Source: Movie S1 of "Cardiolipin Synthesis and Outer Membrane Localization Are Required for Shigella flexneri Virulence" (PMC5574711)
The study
The authors delete S. flexneri genes for making cardiolipin (clsA, clsB, clsC) or moving it to the outer membrane (pbgA), and test how the mutants behave in culture and during infection of human epithelial cells.

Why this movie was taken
It is the wild-type reference for matching movies of mutants. A monolayer of HT-29 human intestinal cells was infected with wild-type S. flexneri carrying IPTG-inducible cyan fluorescent protein (CFP), which marks the bacteria. The HT-29 cells express a plasma membrane-targeted yellow fluorescent protein (YFP). The movie is a single greyscale panel with black side borders; the bright objects are taken to be the CFP bacteria, and no host membrane signal is evident in the first and last frames, so host cell borders cannot be placed. Spinning-disc confocal z-stacks were taken every 2 min for 6 h, starting 2 h after infection; no clock is printed. Scale bar 10 µm.

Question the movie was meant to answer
How do the number, shape, movement and position of wild-type bacteria change over time in an epithelial monolayer?

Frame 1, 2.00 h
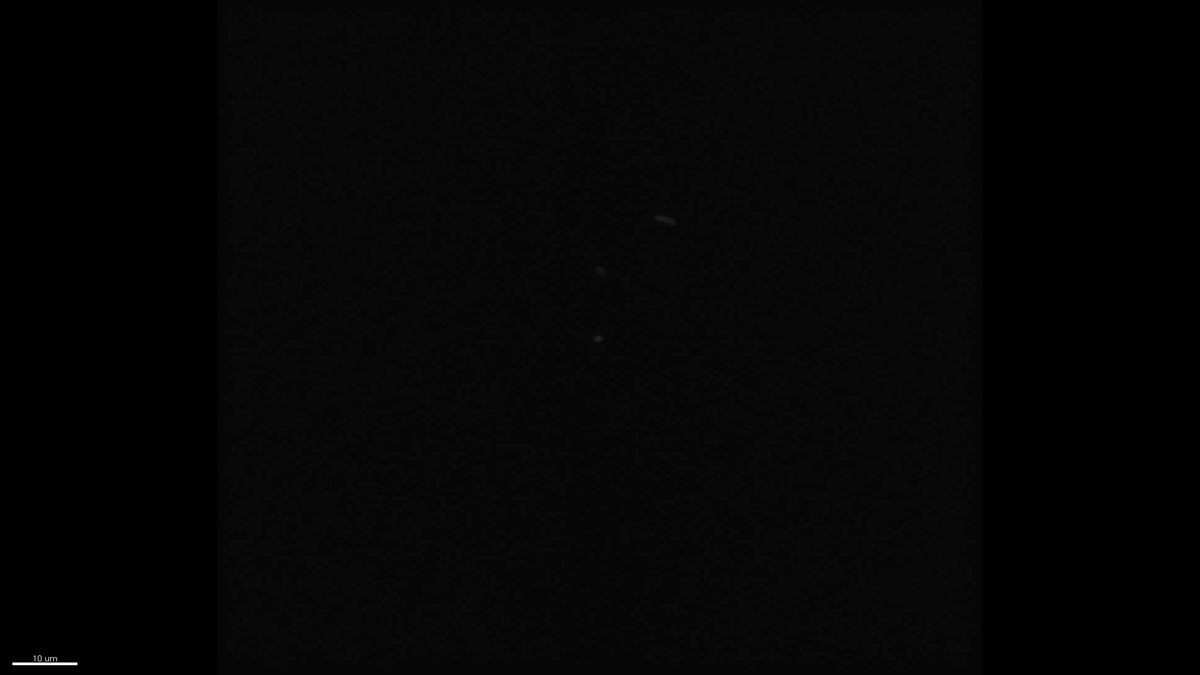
Shigella flexneri is at the founding stage of an infection here, with only three CFP-marked bacteria visible in this patch of the HT-29 monolayer. From other work, Shigella uses a type III secretion system to force its way into epithelial cells, breaks out of the entry vacuole and divides in the cytosol. The outer membrane protein IcsA, concentrated at one pole, recruits host N-WASP and Arp2/3 to build an actin tail, which pushes the bacterium through the cytosol and, in membrane protrusions, into neighbouring cells. Division and polar IcsA both depend on a well-built envelope, so losing cardiolipin, or its PbgA-dependent delivery to the outer membrane, could affect growth, shape or spread. This wild-type movie sets the baseline for those comparisons.

The bacteria lie singly, roughly 10 µm or more apart, with no cluster yet to show that any has multiplied locally. One is a rod about 3 µm long, perhaps nearing division; the other two look nearer 2 µm, either because they are shorter or because they are tilted in depth. Their CFP is faint, probably because induction is recent. With no host membrane visible, one frame cannot show whether they share a cell, remain in vacuoles or have begun moving on actin.

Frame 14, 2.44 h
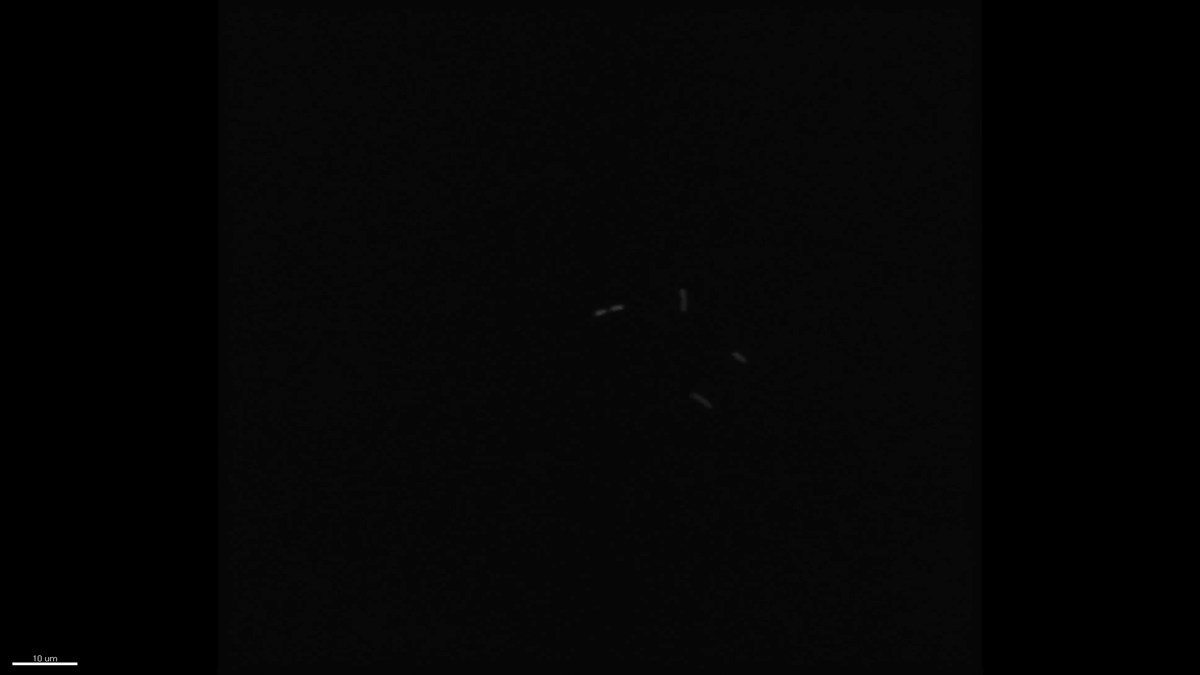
The Shigella are now both moving and multiplying, so at least some have probably escaped their vacuoles into host cytosol. The rods turn and shift independently, covering several micrometres, perhaps as much as 10, within about 4 min. Drift of the monolayer might explain part of their shared displacement, but not their separate turns and changing spacing. Shigella has no working flagella, so IcsA-driven actin assembly is the likely motor, although no actin is labelled here. Paths are hard to link between frames, so speeds and identities are uncertain.

Three bacteria became four between about 2.20 and 2.30 h, most simply because the longest rod split, although entry from another depth remains possible. The bacteria at 2.44 h include a pair joined end to end, about 5 µm long with a dim gap at the middle, as expected late in septation. The rods remain scattered, which suggests that motility separates daughters before a microcolony forms. Without membranes, spread to a neighbouring cell cannot be judged.

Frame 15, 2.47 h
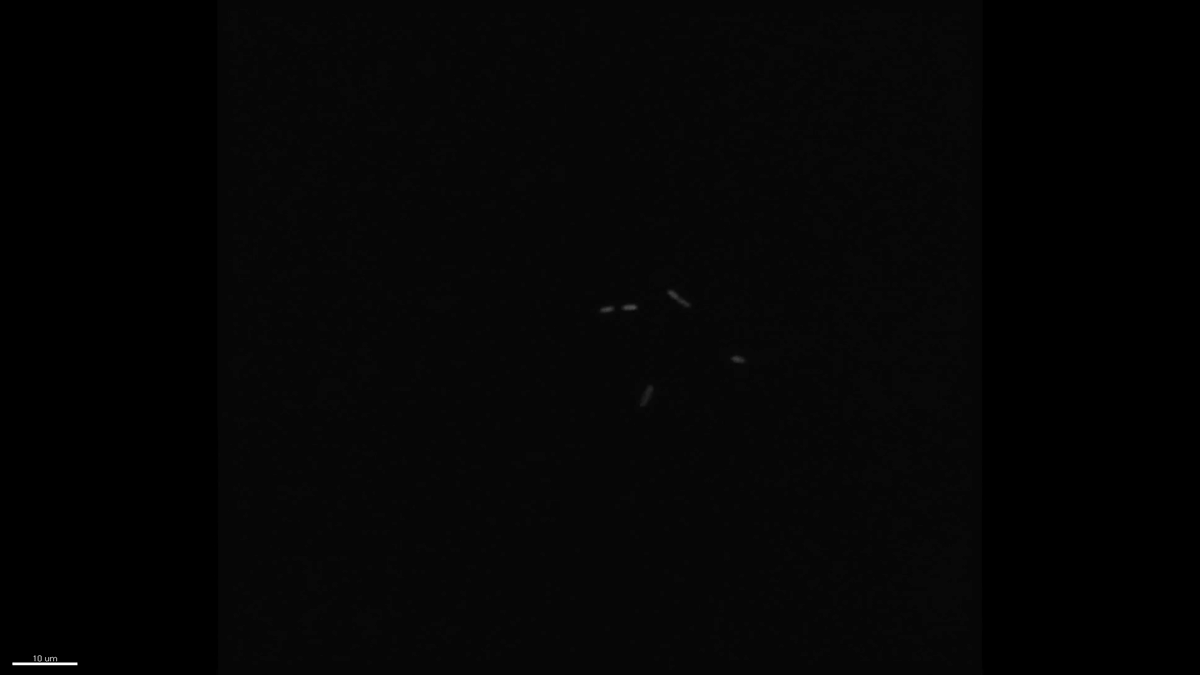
The joined Shigella pair has finished dividing, or very nearly so. The dim septal region has widened into a clear gap of about 1 µm, with each daughter about 2 µm long, bringing the visible count to five. The daughters are still nearly aligned, so motility has not yet scattered these siblings. Another rod, about 4 µm long, now shows a slight narrowing near its middle and may divide next, although its apparent lengthening could partly reflect a change in tilt.

Movement is strikingly uneven. If matched correctly, the dimmest rod travelled about 8 µm in 2 min and turned sharply, while the constricted rod turned nearly in place and its solitary neighbour barely moved. That contrast argues against monolayer drift. A net rate of at least 4 µm/min fits actin-based motility, and the slower bacteria may lack an active tail at present. Without an actin label, or membranes to show obstacles, the reason remains a guess.

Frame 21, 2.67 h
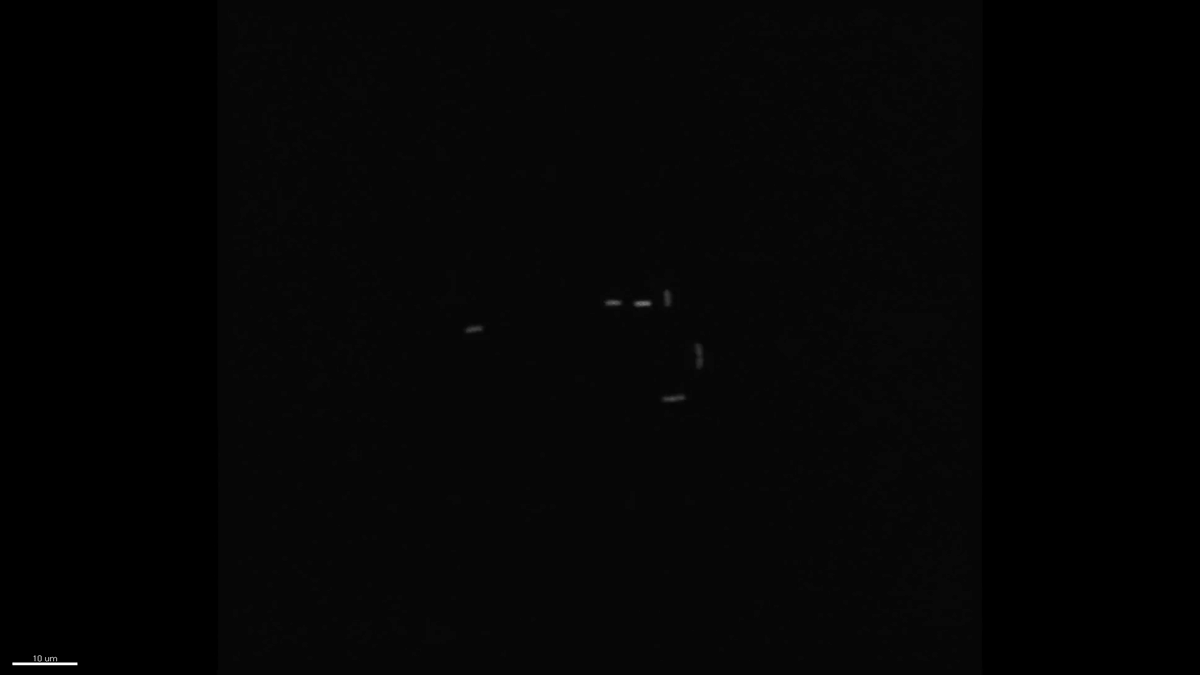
Wild-type Shigella divides and spreads in quick succession here. The constricted rod turned, travelled about 8 µm and resolved into two short daughters by about 2.57 h, raising the count to six. Within the next 2 min those daughters lay about 13 µm apart, so motility, probably IcsA-driven, can break up siblings almost immediately. One then apparently covered about 18 µm in 2 min, although that link is uncertain.

The earlier sibling pair behaves differently. It stays aligned and nearly in place for 12 min, its gap widening only slightly, so division alone does not set bacteria moving. These two may lack productive actin tails or be confined, perhaps by a membrane. The formerly static solitary rod did start travelling after about 2.57 h, so stillness can be temporary.

Both rods below the pair are now about 3.5 µm long with faint mid-cell narrowing, consistent with approaching division. Host-cell crossing still cannot be judged.

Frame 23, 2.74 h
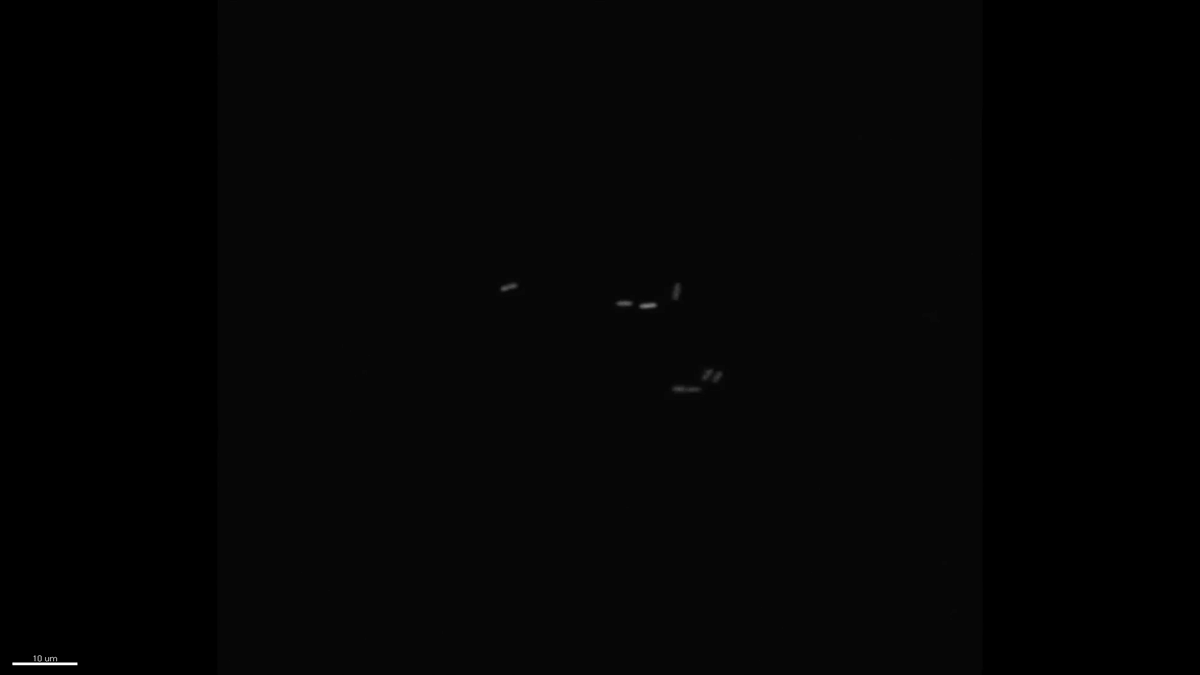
Two more *Shigella* are completing division, raising the visible count from six to seven, or eight if both have fully split. The upright rod below the earlier pair became two short daughters, first meeting in a V and about 2 min later lying side by side. The neighbouring rod bent at mid-cell, then straightened, and is now about 4.5 µm long with a distinct septal gap, so its halves may still be joined. From other work, IcsA sits mainly at old poles, which become the outer ends of a dividing rod. Actin pushing inward from both ends could buckle it at the septum, but that is a guess here.

The short rod beside the earlier sibling pair apparently ran about 18 µm away and back, roughly 9 µm/min each way, if it is one bacterium; exchange with others at another depth is possible. The siblings, meanwhile, crept and closed their gap by under 1 µm, so they are not steadily separating as the last note implied.

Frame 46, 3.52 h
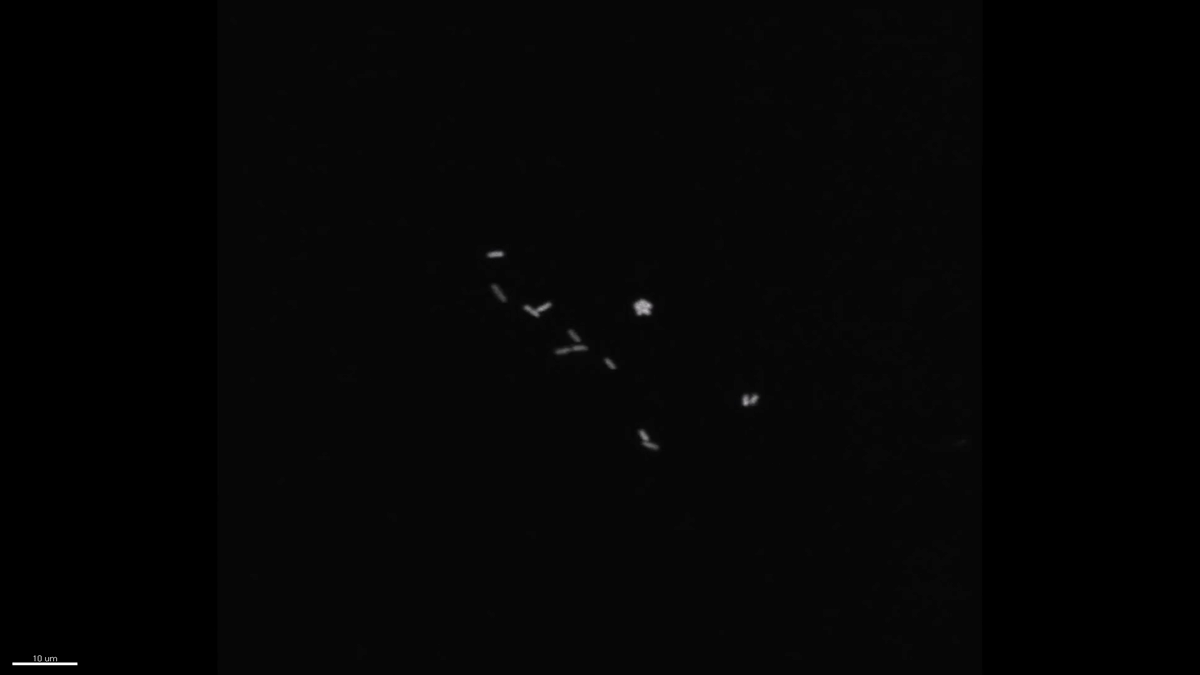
The *Shigella* population has roughly doubled in 47 min, from seven or eight to about 17, while its members split into two behaviours. The motile lineages keep dividing and spreading, with bacteria now strung in a loose diagonal band. The earlier sibling pair instead swung side by side by 2.84 h, constricted, and became a tight cluster of four, then about five lobes, only 3 µm across and nearly stationary. Rods standing on end would explain the rounded lobes, and could hide more bacteria in depth. Growth without dispersal suggests confinement or a lack of productive actin tails; neither is labelled. Their parent rod travelled about 10 µm and turned before 2.44 h, so an unruptured entry vacuole is unlikely; a vacuole formed on entering a neighbouring cell is possible. Motility therefore separates daughters before a microcolony forms only in some lineages.

Stillness is not limited to that cluster. One rod probably shot about 12 µm out of a group of three within 2 min, at about 3.11 h, then stayed close by and divided into a V. That sudden run and stop would fit entry into another host cell, but no border shows this. CFP is also brighter overall, consistent with continuing expression.

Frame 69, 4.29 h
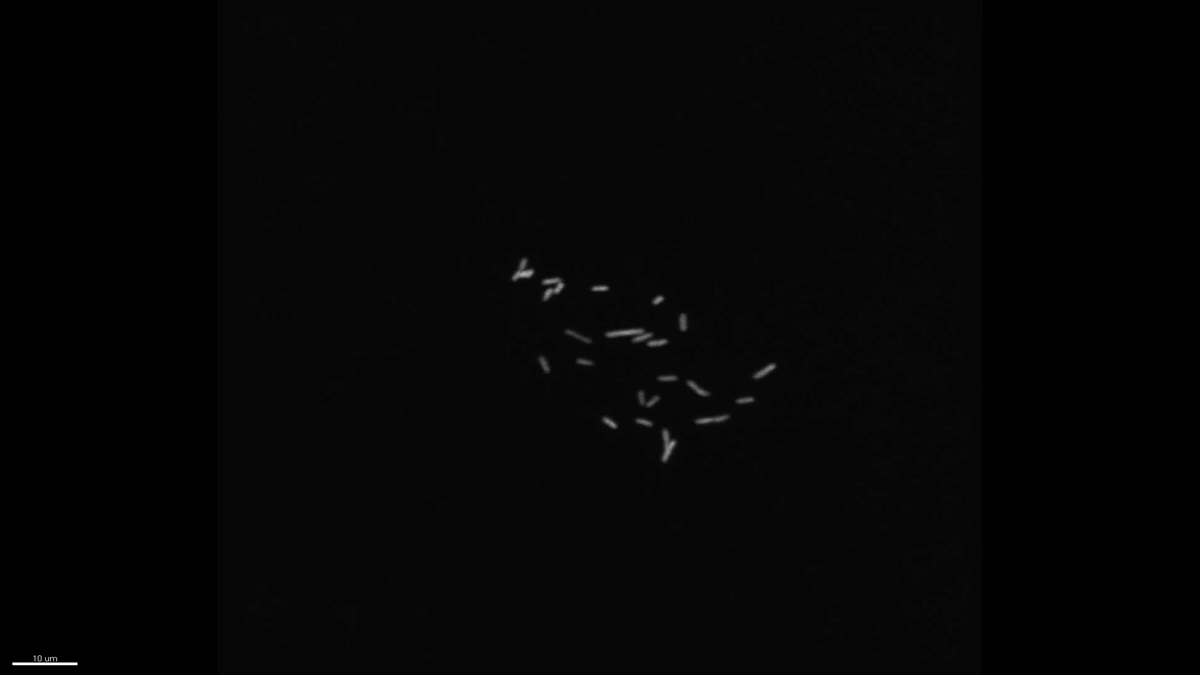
The wild-type *Shigella* is now breaking out of its tight clusters while still dividing, from about 17 bacteria to roughly 30 in 46 min. The compact cluster beside the diagonal band held together until 3.82 h, then opened within 2 min into a loose column of rods. By 4.29 h these rods were scattered among the other bacteria. The V-shaped pair farther out packed together, then released rods between 3.89 and 4.02 h, some 50 min after its founder stopped there. Such abrupt release after prolonged stillness fits rupture of a confining membrane, most likely one formed during cell-to-cell spread. In HT-29 cells, a representative wild-type bacterium took about an hour to go from a membrane protrusion through a secondary vacuole to free cytosol (PMC4236203). A delayed start to actin motility would look similar.

Release is not synchronous: the lowest group fans into a Y but stays near its site. The infected patch is still about 40 µm across, so bacteria have mainly filled gaps rather than advanced its outer edge. Dispersed rods look dimmer than packed ones, so the brightening noted at 3.52 h may partly reflect stacking or upright orientation rather than more CFP.

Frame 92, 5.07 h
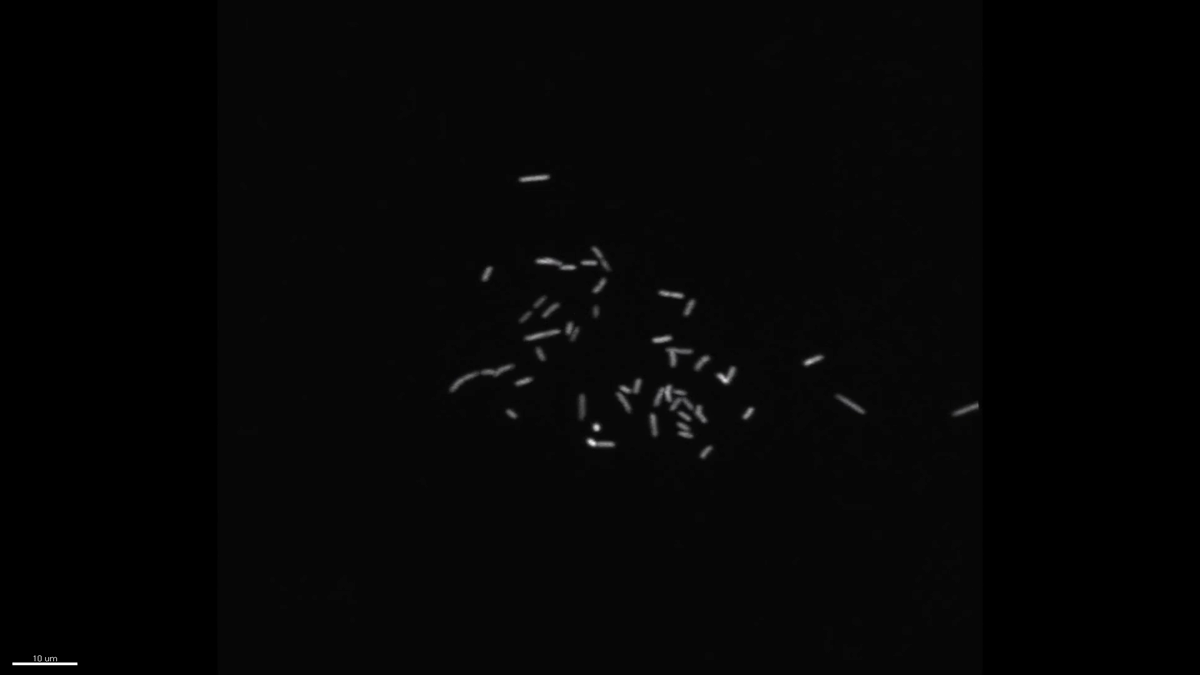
The wild-type *Shigella* now push well beyond their original patch while still multiplying, from roughly 30 bacteria to about 50 in 46 min. The lowest Y-shaped group stayed packed until about 4.43 h, then opened into scattered rods by 4.56 h, another delayed, abrupt release.

Outward spread follows in steps. Rods break out to one side from about 4.70 h, and by 5.07 h one touches the field edge, stretching the infected area from about 40 to 80 µm. Bacteria may now be leaving view, so the count is a minimum. Another rod appeared about 14 µm beyond the upper group by 4.80 h, then stayed nearby and lengthened to about 4.5 µm. This pause fits entry into a new host cell and confinement before escape, though without membranes that is a guess.

Division also continues in the interior, where about a dozen short rods crowd loosely together. Elsewhere, rods line up end to end in a curve, perhaps tracking a host cell's edge.

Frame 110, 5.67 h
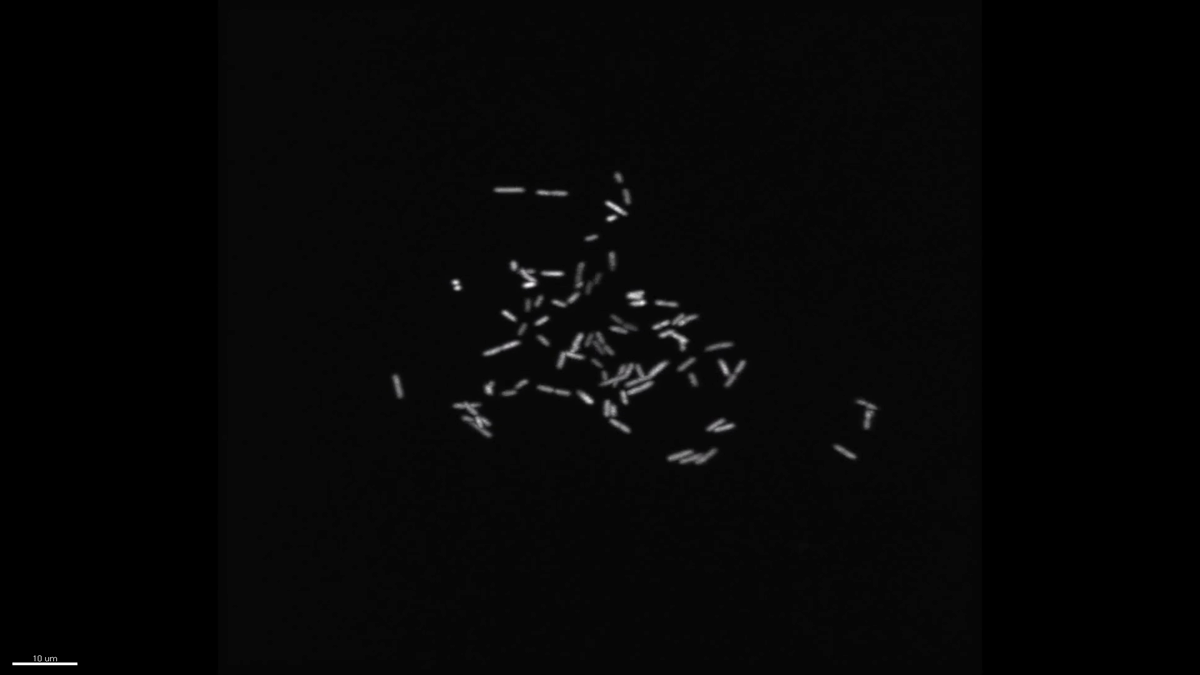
The wild-type *Shigella* keep multiplying and filling in the infected patch while seeding new groups at its rim, rising from about 50 visible bacteria to roughly 90 in 36 min. That is a minimum, because bacteria cross the field edge and overlap.

The outlying rod above the upper group split by 5.27 h. Its daughters drew about 7 µm apart by 5.37 h, then stayed nearly in place, and each grew to about 4.5 µm, one now with a mid-cell gap. That spacing is too wide for one tight vacuole, weakening my 5.07 h guess of confinement; inactive actin motility would fit, as would separate compartments. A second arrival settled near them by 5.37 h, and that site now holds about four bacteria.

A compact bright spot at the patch's lower flank gave way to about five splayed rods, perhaps upright bacteria tipping over and dispersing. Throughout, the bacteria remain short, separating rods without long filaments, so division keeps pace with growth.

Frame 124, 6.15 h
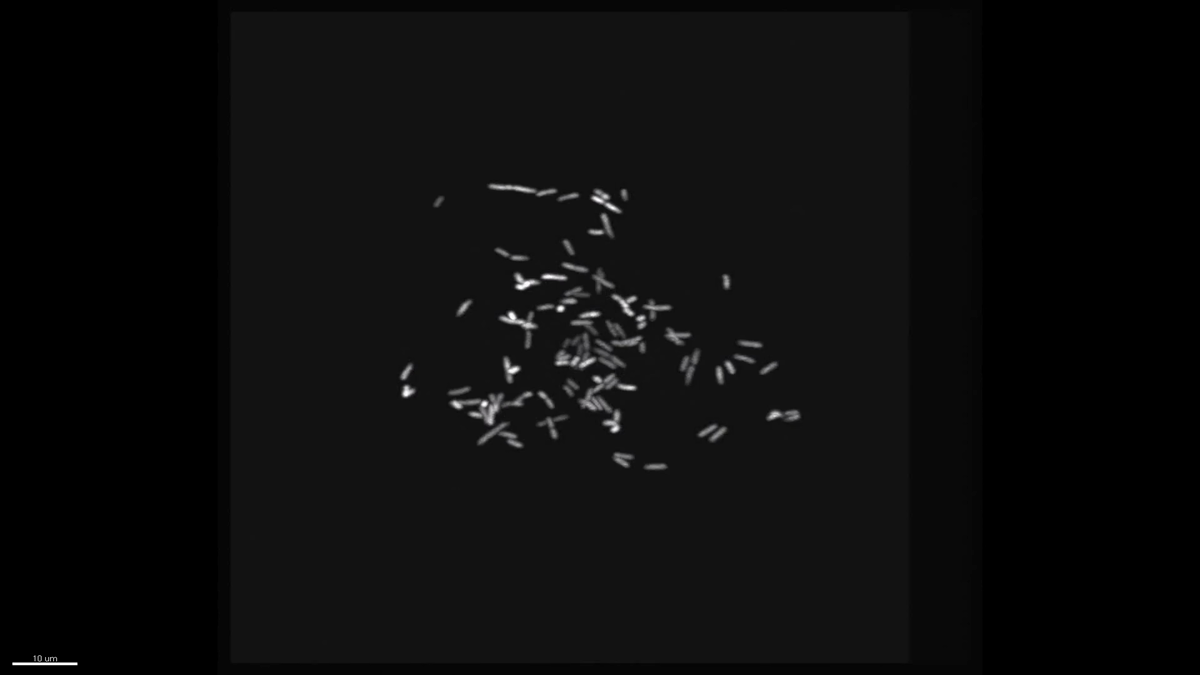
The wild-type *Shigella* now spend their growth on filling the infected patch rather than widening it, rising from about 90 to roughly 120 bacteria in 29 min. The occupied width fell from about 75 to 60 µm, largely because the bacteria farthest out drew inward by 5.74 h, then shifted back and forth. Actin-driven turning could do this, so motility does not guarantee outward progress; host-cell movement is an alternative.

The upper group gives the clearest growth estimate. Its stationary rod lengthened from about 4.5 to 7 µm, roughly a 45 min doubling time, and now looks like daughters still joined end to end, so separation can lag growth locally. Its neighbour divided by 5.84 h; the daughters first lay side by side, then strung into a line, perhaps along a host-cell edge.

Dispersal remains uneven. A three-rod group at the lower rim scattered within about 4 min, while a nearby parallel pair barely moved throughout. The left outpost grew from one rod to about three without leaving its site.

